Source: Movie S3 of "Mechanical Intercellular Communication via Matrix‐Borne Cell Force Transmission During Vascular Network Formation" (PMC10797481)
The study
The authors place human umbilical vein endothelial cells on suspended mats of synthetic electrospun dextran methacrylate (DexMA) fibres carrying the adhesive peptide RGD, and test how the physical properties of the mat affect the cells and their interactions.

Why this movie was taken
It is the single-cell test of fibre density. One cell is patterned at the centre of a suspended mat, either low or high density; density was set mainly by fibre collection time, and crosslinking matches the study's lowest stiffness condition. Cyan is LifeAct-GFP (F-actin, shows the cell), magenta is rhodamine-labelled fibres, white is 1 µm fluorescent beads embedded in the fibres, which serve as position markers for the mat. Frames are confocal maximum projections every 10 min for 12 h, starting right after patterning. Title cards name the condition; the opening card reads "Low Stiffness Low Density", and the high density condition presumably follows in sequence. A clock is printed at top left. Scale bar 100 µm.

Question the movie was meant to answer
How do a single cell's shape and the positions of the surrounding fibres and beads behave over time, and does this depend on fibre density?

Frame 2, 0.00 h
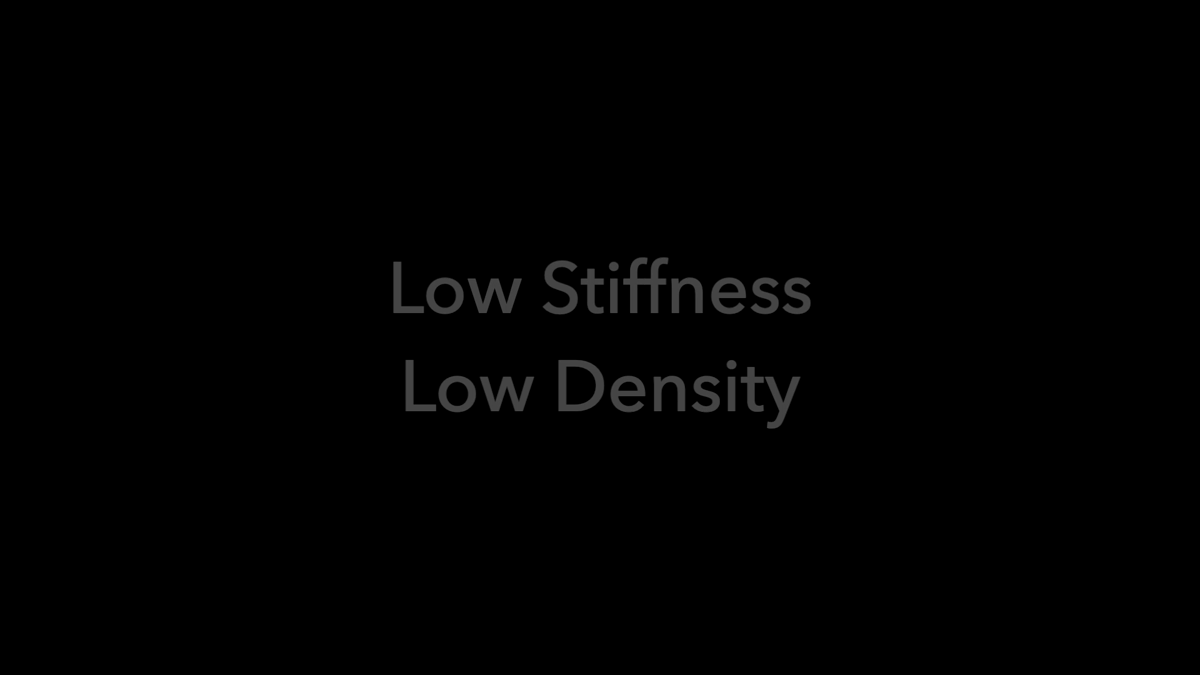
The system is a single human umbilical vein endothelial cell on a suspended, fibrous imitation of extracellular matrix. Its integrins can bind the RGD peptide on the DexMA fibres and, through adhesion complexes, couple them to actin. In endothelial cells generally, actin polymerisation pushes protrusions outward along adhesive surfaces, while myosin II pulls on actin bundles anchored at those adhesions. Because the mat hangs free, that pull can bend, slide or gather fibres rather than meet a rigid base, and the resistance the cell feels in turn shapes its adhesions and spreading.

Fibre density could act in opposing ways. A sparse mat offers fewer adhesive paths, but each fibre probably has fewer neighbours restraining it, so it should be easier to recruit; a dense mat offers more ligand but should share the load and resist as a whole. LifeAct-GFP will report the cell's F-actin and outline, rhodamine the fibres, and the embedded beads local mat displacement, although forces themselves are not measured.

No biology is visible yet: the frame is a title card announcing the low stiffness, low density condition. The cell that follows should be freshly patterned, and probably still rounded, with its early adhesions only beginning to form.

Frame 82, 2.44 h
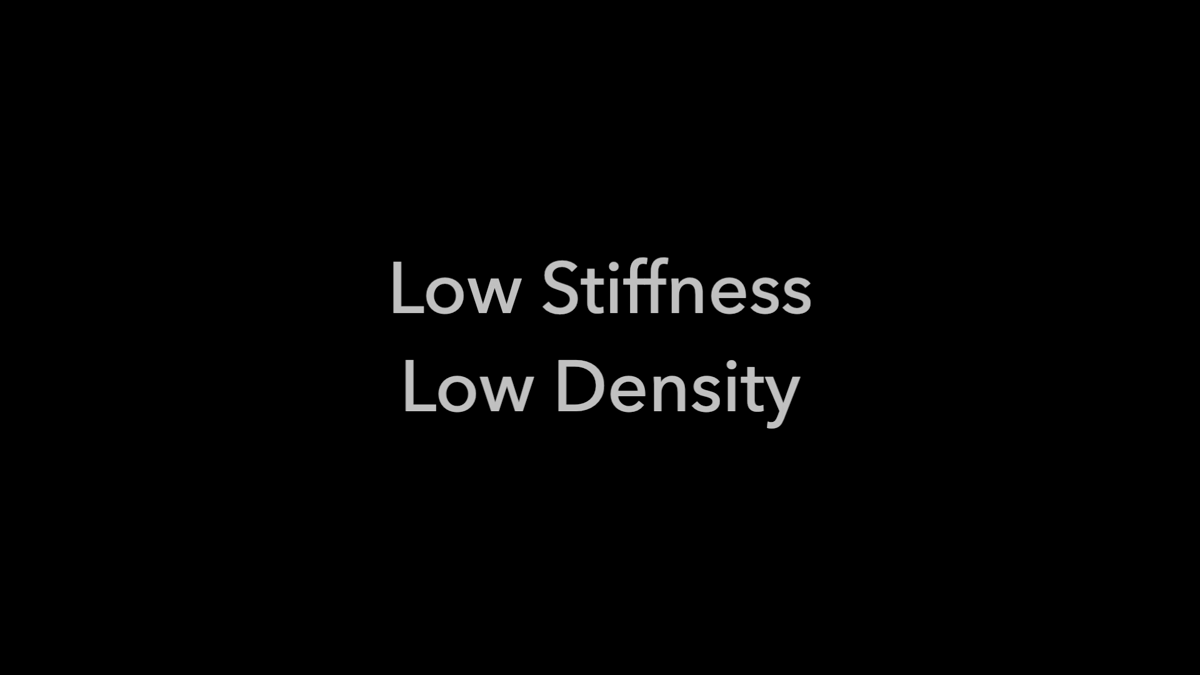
The endothelial cell and its mat have not yet appeared: the low stiffness, low density title is still showing, so nothing has been learned about spreading, actin or fibre movement. The 2.44 h in the label is derived from frame number and counts title frames, so it should not be read as time the cell has spent adhering; no clock is printed here, and the biological start is when the first clocked image arrives.

That matters because endothelial cells elsewhere typically attach and begin spreading within the first hour or so, and by two hours would often have substantial protrusions. Here the first image of the cell should still represent a point right after patterning. Bead and fibre positions in that image will be the closest available reference for later displacement, although any pulling before imaging began would already be included in it.

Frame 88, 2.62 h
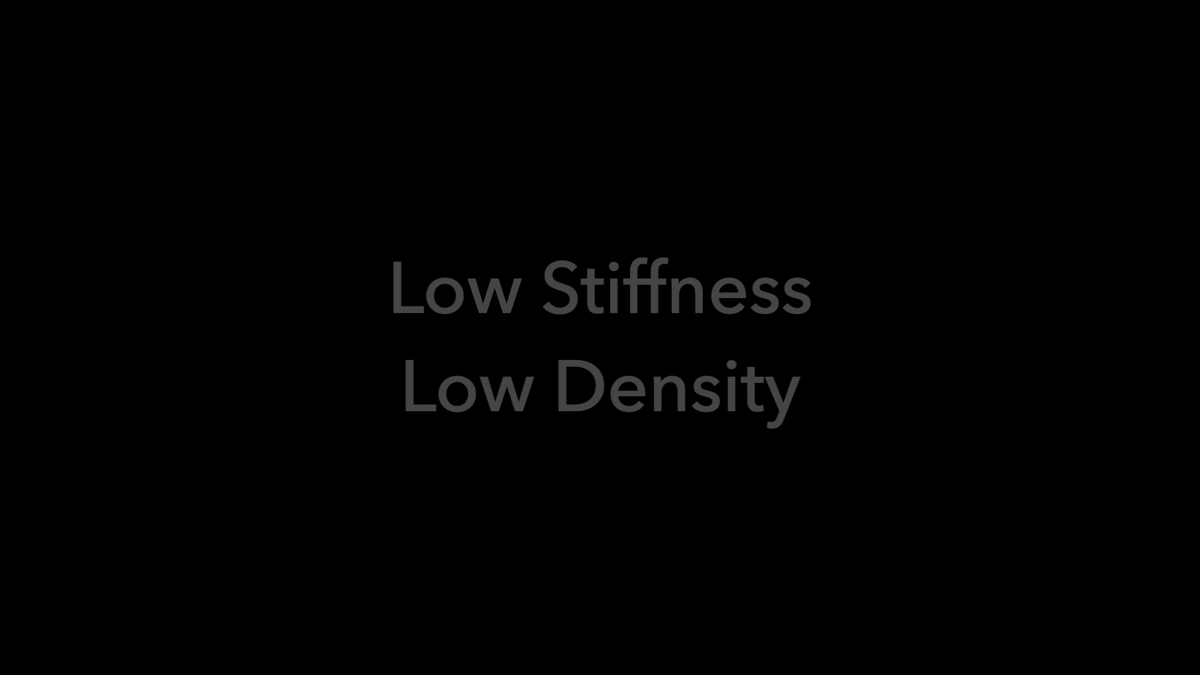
The endothelial cell and its fibres are still out of view: only the title card is fading, so no LifeAct-GFP, fibre or bead signal has appeared and nothing about adhesion or pulling can be read from this interval. The fade is an editing transition, not a loss of fluorescence.

When the cell does appear, the useful test will be whether its protrusions and the mat move in opposite directions. A cell that is only spreading would extend F-actin outward along fibres while the beads stay put; a cell that is also contracting through its adhesions should draw nearby beads and fibres toward itself, with displacement probably falling off with distance. Beads all shifting together in one direction would instead suggest drift of the whole mat.

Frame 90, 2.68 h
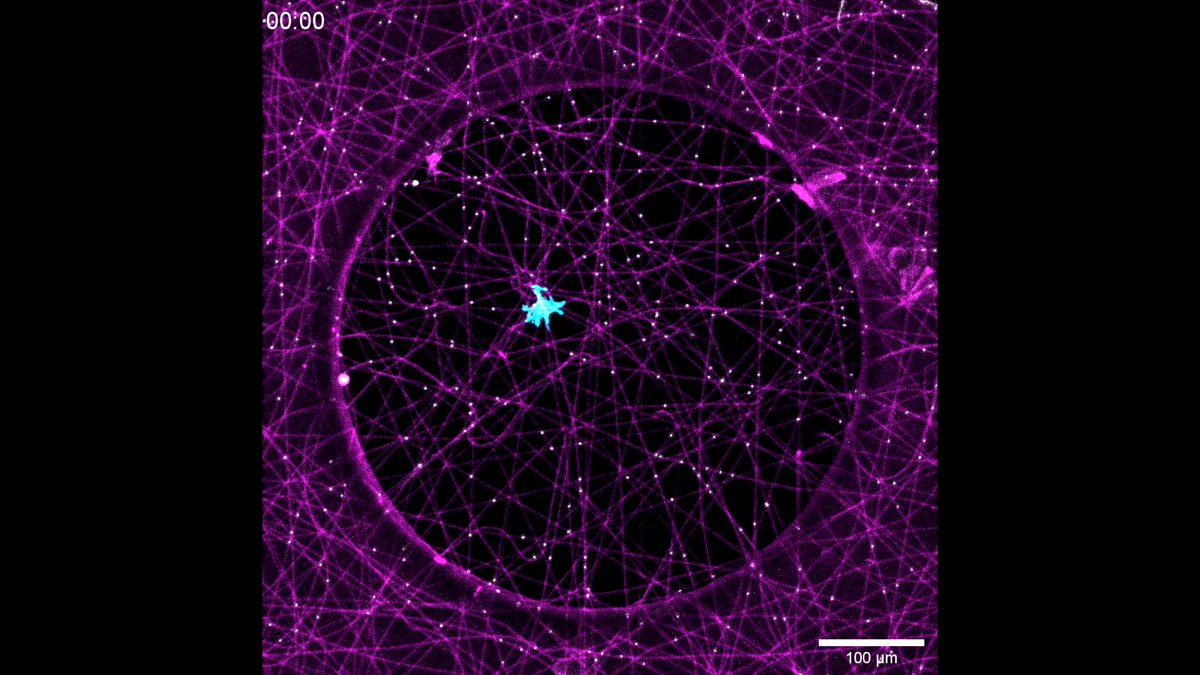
The endothelial cell has already attached and begun to protrude when the clock reads 00:00. LifeAct-GFP shows a compact body about 40 µm across, with several short, pointed, actin-rich arms, which corrects my expectation of a rounded cell. The arms probably form because adhesion is possible only where RGD-bearing fibres pass: integrins grip along single fibres, and actin pushes out there rather than as a broad sheet across the open gaps.

The mat spans a well roughly 500 µm wide, and its fibres continue onto the surrounding support, so they are held at the rim and free to move in between. Beside the cell, several fibres converge into a small tangle. That could be early actomyosin pulling, but one image cannot separate it from a chance crossing, and curved, slack-looking fibres also lie far from the cell. Bead positions here are the reference: inward movement centred on the cell would support recruitment.

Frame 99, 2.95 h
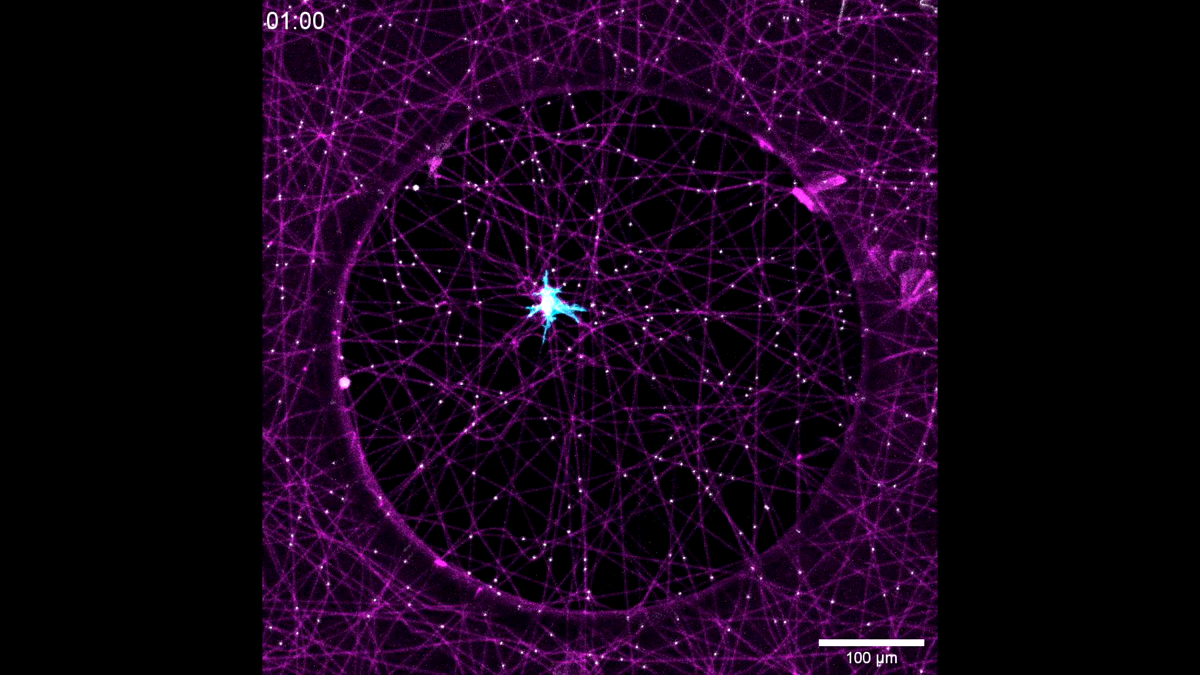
The endothelial cell is now doing two things at once: extending actin protrusions outward and pulling the mat in. Over the first hour its short arms lengthen into thin spikes, taking its span from about 45 to 60–65 µm while the body stays compact. The arms are exploratory: an upper side arm present at 30–40 min is gone by 1 h, while another has lengthened, probably because some fibre contacts hold and others fail.

The mat answers from every side. Relative to the still rim, beads out to 130 µm from the cell have moved about 8 µm toward it, and beads 130–200 µm away still move about 4 µm. This centred convergence cannot be drift. It fits myosin II pulling through integrin adhesions, since blocking myosin or ROCK greatly reduces fibre reorganisation by endothelial cells on such mats (PMC6327038), and it shows that sparse fibres carry the pull far beyond the cell's own reach. LifeAct increasingly overlaps fibre or bead signal within the body from about 20 min, consistent with fibres gathering there, although a projection cannot prove contact.

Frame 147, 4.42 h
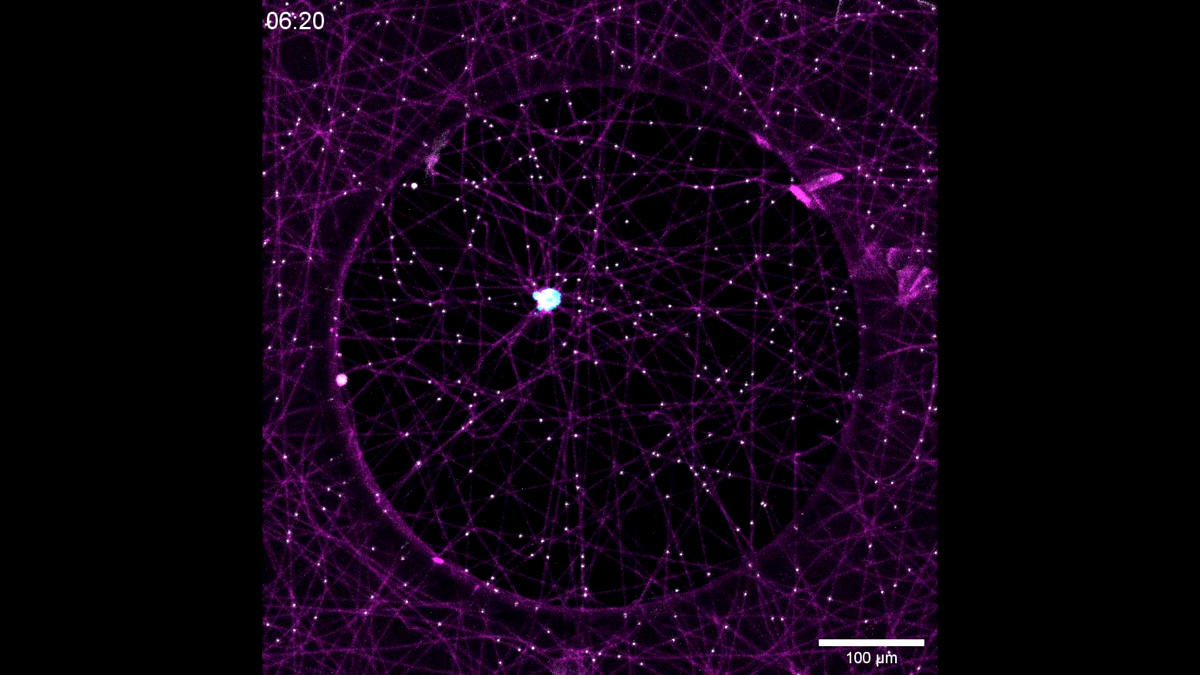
The endothelial cell fails to stay spread and contracts into a ball on the fibres it has gathered. This is not a steady decline: its spikes are gone by 01:50, new ones are out from 02:10 to 02:40, these are stubs by 03:40, and from 03:50 the cell is rounded, about 30 µm across. Small round blebs come and go on its surface. Blebs generally form where cortical contraction drives membrane outward, so the cell is probably still alive and contractile, but no longer holding arms on the fibres.

The mat partly relaxes with it. Beads 40–130 µm away had been drawn in about 11 µm by 03:20; as the cell rounds they slip back to about 7 µm by 06:00. So part of the gathering was elastic strain held by the arms, while most persists, through entanglement or the tension still exerted. Strands radiate from the cell, and the knotted fibres on one side have drawn into a straighter bundle pointing at it.

Whether yielding fibres caused the collapse, by giving adhesions too little resistance, is a guess. Mitotic rounding is unlikely: it lasts about two and a half hours without division.

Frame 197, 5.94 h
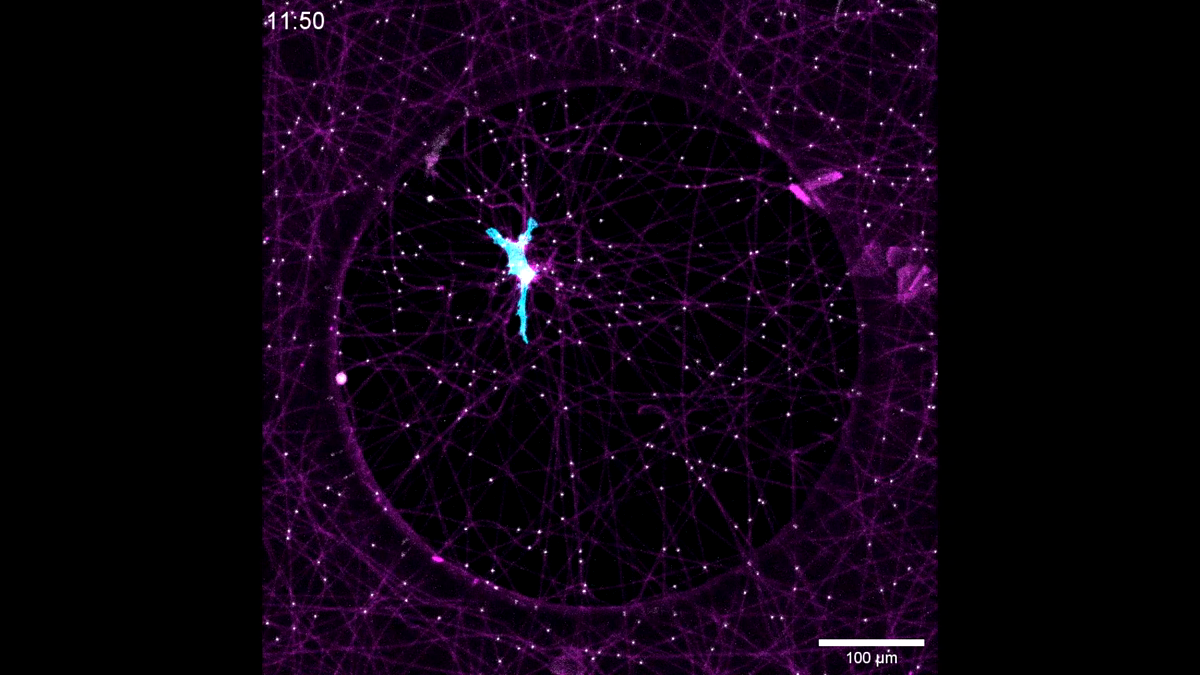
The endothelial cell recovers from its collapse and then recruits fibres more strongly than at any earlier time. It stays rounded and blebbing until 07:50, throws out several thin arms at 08:00 that are gone ten minutes later, and protrudes lastingly from 08:30. It is star-shaped at 10:00, spreads a broad body with one long, thin process at 11:00, and by 11:50 has narrowed into a three-armed shape about 120 µm long.

Protrusion comes first and traction follows. Beads 40–130 µm away hold still from 06:00 to 08:20, about 7 µm inward of their starting positions, then converge to about 28 µm by 10:40 as the new arms presumably find fresh RGD contacts. Even a large bead near the rim moves about 20 µm inward, while rim markers hold still. Fibres packed under the cell earlier may have given it enough ligand and resistance to respread, although a slow change inside the cell could also explain the delay.

The cell body shifts roughly 40 µm, carrying the gathered fibres on one flank. After 10:40, as it narrows, beads on one flank slip back several micrometres while some in line with the long process keep coming, so tension is being redirected along the new axis.

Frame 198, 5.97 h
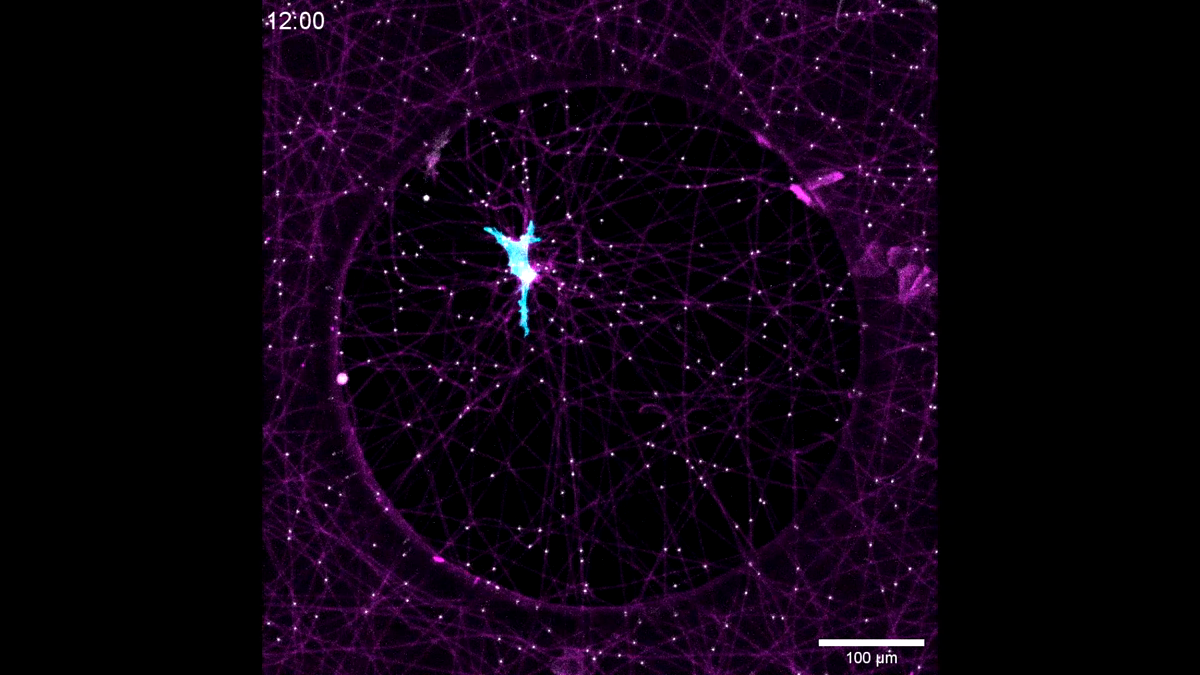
The endothelial cell ends the low density run still pulling, and its traction now runs mainly along its long process. Over these 10 minutes the process shortens by about 8 µm, while two beads just beyond its tip move roughly 15 µm toward the cell. A farther bead moves about 8 µm, and more distant ones only a few. This fall-off, with rim markers nearly still, argues against drift and fits myosin pulling through adhesions on loosely held fibres. The beads move farther than the tip does, so the cell is probably hauling fibres in past its end rather than just letting go.

Beads in line with the opposite arms also move a few micrometres inward, but the large bead near the rim slips back outward by about 5 µm, perhaps because a contact released. The actin-rich arms also change, one narrowing and another forking. After 12 h neither shape nor matrix has settled, although the dense mat is still needed to tie this to density.

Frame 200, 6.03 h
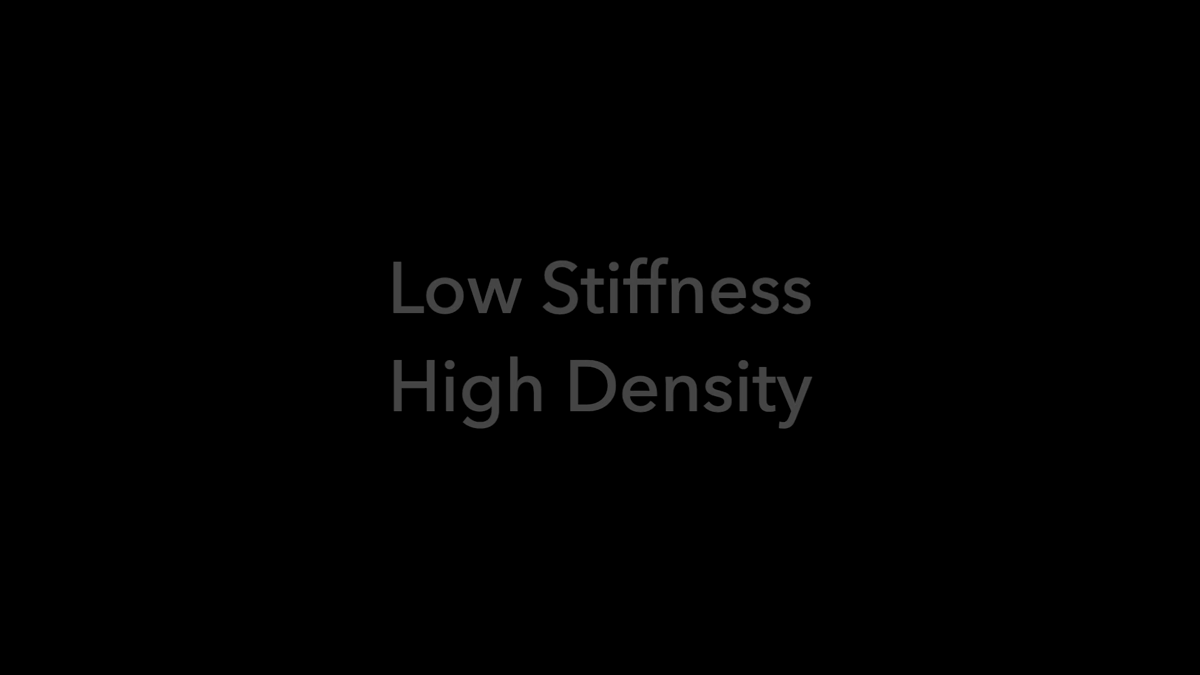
The low density endothelial cell has finished its 12 h run. The movie now turns to a different cell on a different mat, announced by the low stiffness, high density title, so no biology has happened in between and the clock should restart at 00:00.

With crosslinking matched, each fibre should be about as compliant as before; what changes is how many fibres the cell can grip and how many neighbours hold each one in place. If the sparse-mat cell collapsed because its fibres yielded, a cell on the dense mat should keep its actin-rich protrusions longer, spread more broadly, and move nearby beads less. If it instead rounds up and respreads on a similar schedule while beads stay put, a cause inside the cell becomes more likely. Strong inward bead movement would mean that added density does not prevent recruitment. With one cell per condition, any difference is suggestive only.

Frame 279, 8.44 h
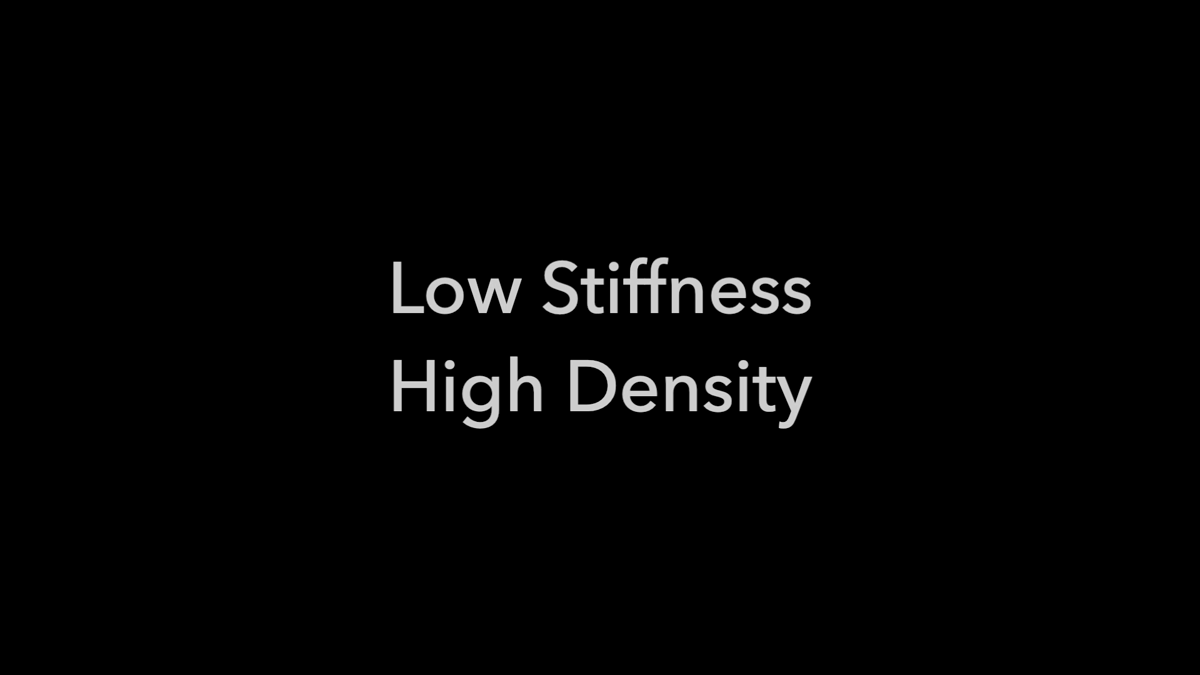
The high density endothelial cell and its mat are still out of view: only the title card has shown and begun to dim, so this interval says nothing about adhesion, actin or fibre recruitment. The roughly 2.4 h that pass in the label are not time the cell has spent spreading.

Because density was set mainly by how long fibres were collected, the dense mat is probably also deeper, with more crossings between layers. The cell could then grip fibres on several sides, and pulling one fibre would load many others, spreading displacement thinly over a wider area. Small bead movements would therefore not by themselves mean weak myosin contraction. The fairest first comparison is with the sparse-mat cell at 00:00, which was already about 40 µm across with short arms; the next is around 01:50, when that cell had lost its spikes.

